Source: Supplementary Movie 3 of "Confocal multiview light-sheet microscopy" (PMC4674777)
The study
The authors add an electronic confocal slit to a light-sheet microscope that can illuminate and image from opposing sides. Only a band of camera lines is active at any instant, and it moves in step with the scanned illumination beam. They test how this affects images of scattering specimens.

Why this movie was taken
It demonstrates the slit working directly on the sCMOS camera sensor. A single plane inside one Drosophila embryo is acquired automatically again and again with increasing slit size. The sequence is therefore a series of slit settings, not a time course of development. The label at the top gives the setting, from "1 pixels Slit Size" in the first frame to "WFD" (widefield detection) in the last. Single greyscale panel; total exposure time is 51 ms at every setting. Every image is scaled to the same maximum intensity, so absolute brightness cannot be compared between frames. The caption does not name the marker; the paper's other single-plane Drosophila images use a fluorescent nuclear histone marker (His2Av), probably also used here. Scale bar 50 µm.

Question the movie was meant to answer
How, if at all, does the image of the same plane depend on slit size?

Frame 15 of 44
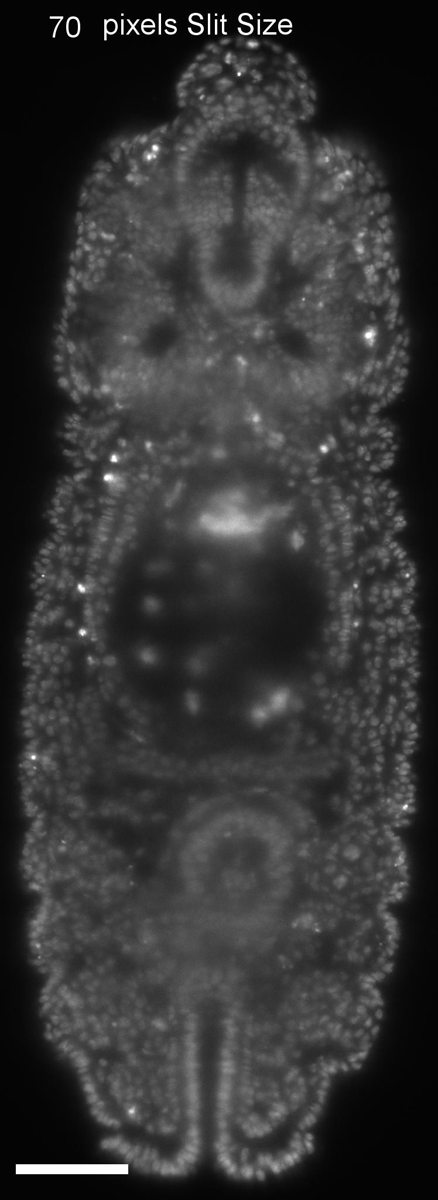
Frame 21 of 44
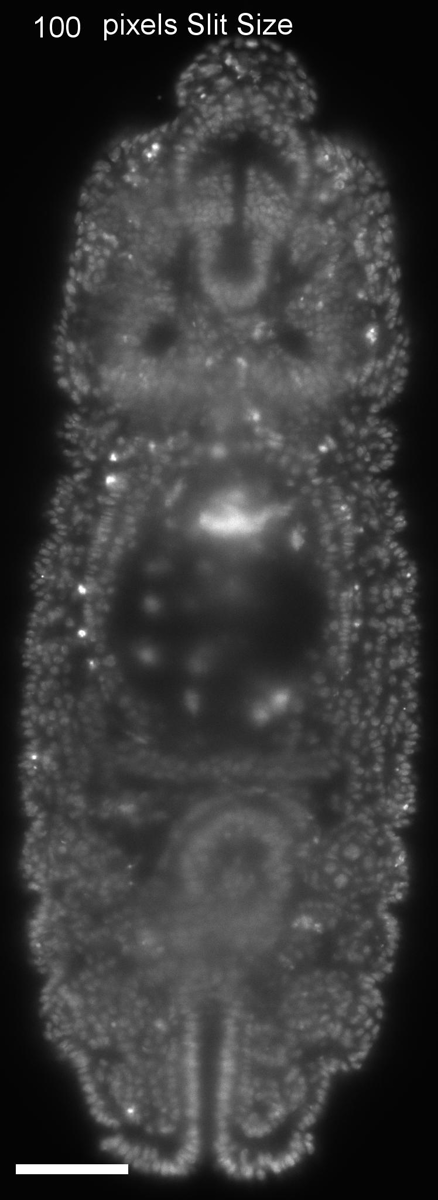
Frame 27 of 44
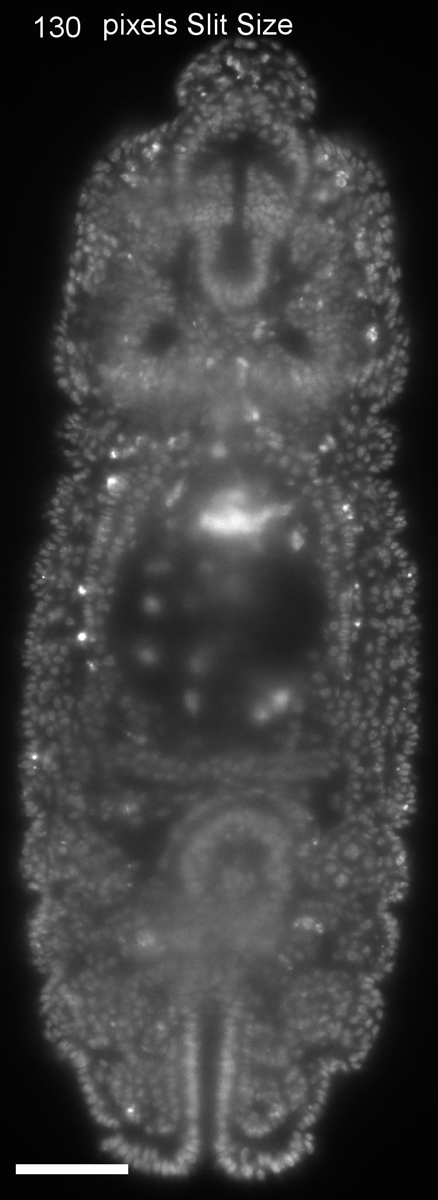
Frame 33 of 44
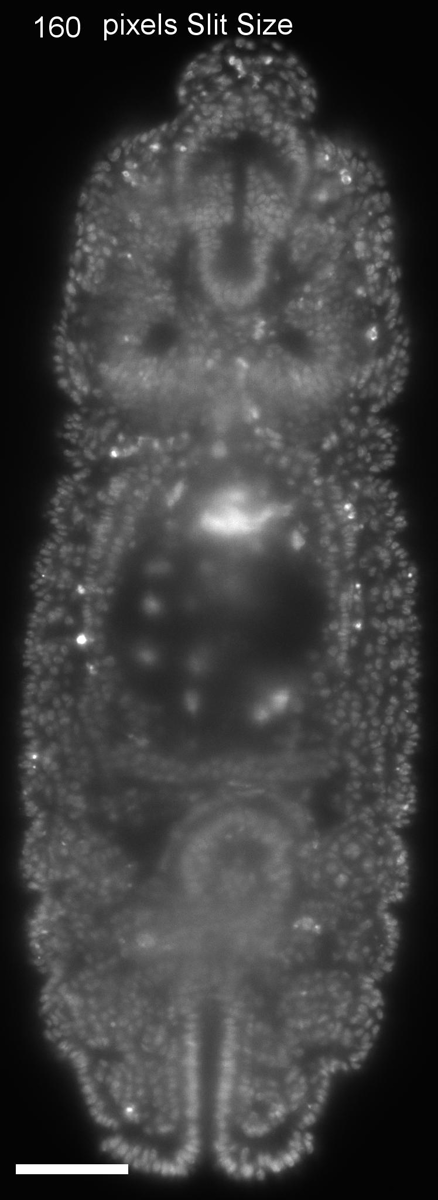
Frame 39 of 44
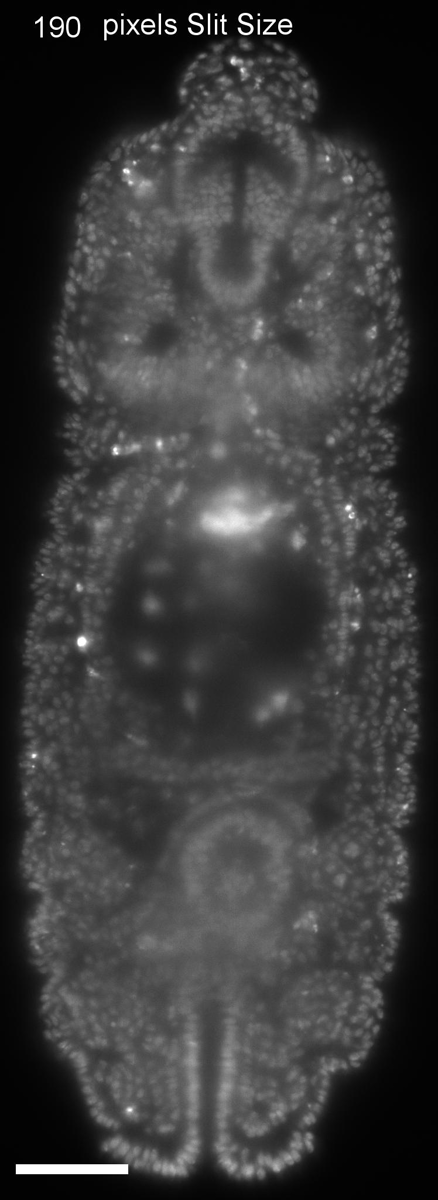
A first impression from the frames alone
Scattered neck bodies form a transverse file, and its inner members advance toward the midline. Seen: separate spots become a short row by about frames 33-39. The inner member moves toward the midline step by step. In the last step the middle and inner spots both jump further the same way, the middle one becomes dominant and the outer one fades, while nearby nuclei barely shift. Known: embryonic hemocytes clear dying cells and migrate along tissue interfaces. Inference: a shared direction within a narrow file suggests cells using one track between tissues, perhaps the furrow between head and trunk. A sheet of tissue sliding past, or a slanted structure crossing the plane, could give the same picture. The slit series has unintentionally recorded motion.

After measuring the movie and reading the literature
A neck strip shifts inward beneath still skin
During a camera test on one fly embryo, a narrow strip of spots beneath the skin of the neck, including two of three bright specks in a row, moved a few micrometres toward the midline while the skin beside it stayed almost still; dim spots moved too, so the bright specks may simply be carried rather than crawling.

What this movie cannot test comes first: it has no cell marker, no timestamps and one plane, so neither the identity of the bright bodies nor their speed or depth is known. It is one side of the neck of one embryo.

Real motion was recorded there. Of three bright bodies in a row beneath the skin, two move inward step by step: the inner one in 18 of 19 frame steps and the middle one in 17 of 19 over frames 24-43. The inner body covers 5.5 µm from frame 13 to 43 and about 2 µm more in the last step. The outer body instead moves forward until the last step. The adjacent skin, as a patch, drifts no more than 0.8 px. Slit width is not the cause: on fixed data it moves spots by a median of 0.14 px.

The reading as a file of cells on a track does not follow. In the last step, all 7 spots tracked in the strip move inward by more than 1 px, including 4 dim ones, against 1 of 15 in the skin and 2 of 9 in the tissue behind. Over frames 33-43 one dim spot travels as far as the middle and inner bodies (4.1 against 4.3 and 4.4 px). The simplest account is that the strip shifts or deforms and carries its contents. Not everything fits: two other dim spots barely move in x in frames 33-43, and the middle and inner bodies go about twice as far as dim neighbours in the last step. Some crawling is therefore possible. So is a slanted structure changing depth, since a beaded streak joins the outer and middle bodies, and the inner one dims and recovers. For frames 24-43 only the inner body exceeds the 95th percentile of all tracked spots; the other two are level with it.

The row is also not three wanderers assembling. Its ends are present from frame 13 and its middle grows out of the streak; it stretches from 40.8 to 48.6 px. Part of the final fading is image scaling, since references lose up to 26%. The bright body on the other side moves away from the midline.

The paper plots this series only as contrast against slit size and I found no mention of motion. The nearest result I opened shows marked fly macrophages moving with corpses; nothing here establishes that these are such cells. The practical lesson is modest: frames at different slit sizes are not exactly the same scene. Stacks at a fixed slit with hemocyte and caspase reporters, and tracking of unlabelled neighbours, would separate crawling from carriage.

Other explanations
1. Active movement of hemocytes carrying dead-cell nuclei, 0.25. FOR: M and C outpace dim neighbours in the last step (4-5.5 px against 1.2-2.6); bright spots across the embryo move more than dim ones (median 3.1 px, n=18, against 1.7, n=574), some in other directions; fly macrophages are known to move with corpses. AGAINST: D, a dim spot, keeps pace; identity and speed unknown.
2. Slanted or branched structure crossing a locally changing plane, 0.20. FOR: beaded streak from A through M toward C; C dims and recovers (flux 4116 -> 2877 -> 9833); B vanishes; row patch correlation falls to 0.33. AGAINST: the epidermis and the patch behind keep ZNCC 0.82 and 0.64, so no uniform plane change; C's position advances smoothly through its dim phase. A local depth change cannot be excluded.
3. Slit, drift or display artefact as cause of displacement, 0.05. AGAINST: fixed-data control, whole-frame shift within about 0.4 px. Scaling and saturation do contribute to M's apparent dominance and A's fade: references dim by up to 26%. The large last step may just be a longer wait; other bodies gave no consistent estimate.

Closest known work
Nearest opened: PMC7612538 (passages): marked fly macrophages, stages 12-16, stay highly motile while carrying corpses. Same only if these bodies are corpses in macrophages; that paper shows identity and timing, this movie neither. Left as new: only the position in this neck strip.
PMC5695906 (opened, passages): hemocyte routes and speeds (about 2.4-3.1 µm/min around the nerve cord); marked cells, different route.
PMC7428013 (opened, passages): macrophages disperse between epithelium and nerve cord and clear dying cells; ventral midline.
PMC13661273 (opened, passages): Xenopus embryonic myeloid cells guided by ectodermal tissue flow and argued not to be merely dragged; same active-or-carried question, other animal.
PMC2830251 (not opened): protocol for filming embryonic hemocytes.

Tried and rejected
My first draft leaned towards independently moving bodies; the compartment count moved me to a shifting strip. Whole-frame drift and epidermal motion as the cause: rejected. Slit width moving spots: rejected. Mirror-image inward file on the other side: not found. Time gap before f44 from other bodies: inconsistent. Forward track of strand spot (138,439) jumped to M near f39-40 and was not used. Flux run crashed once, repeated. Rejected-light panel of Movie 2 (median 6.15 px) is wandering peaks on featureless haze and was not used as a control. Movies 1 and 4 were opened but not measured: one is an animation of parked-beam images and the other a rendering.

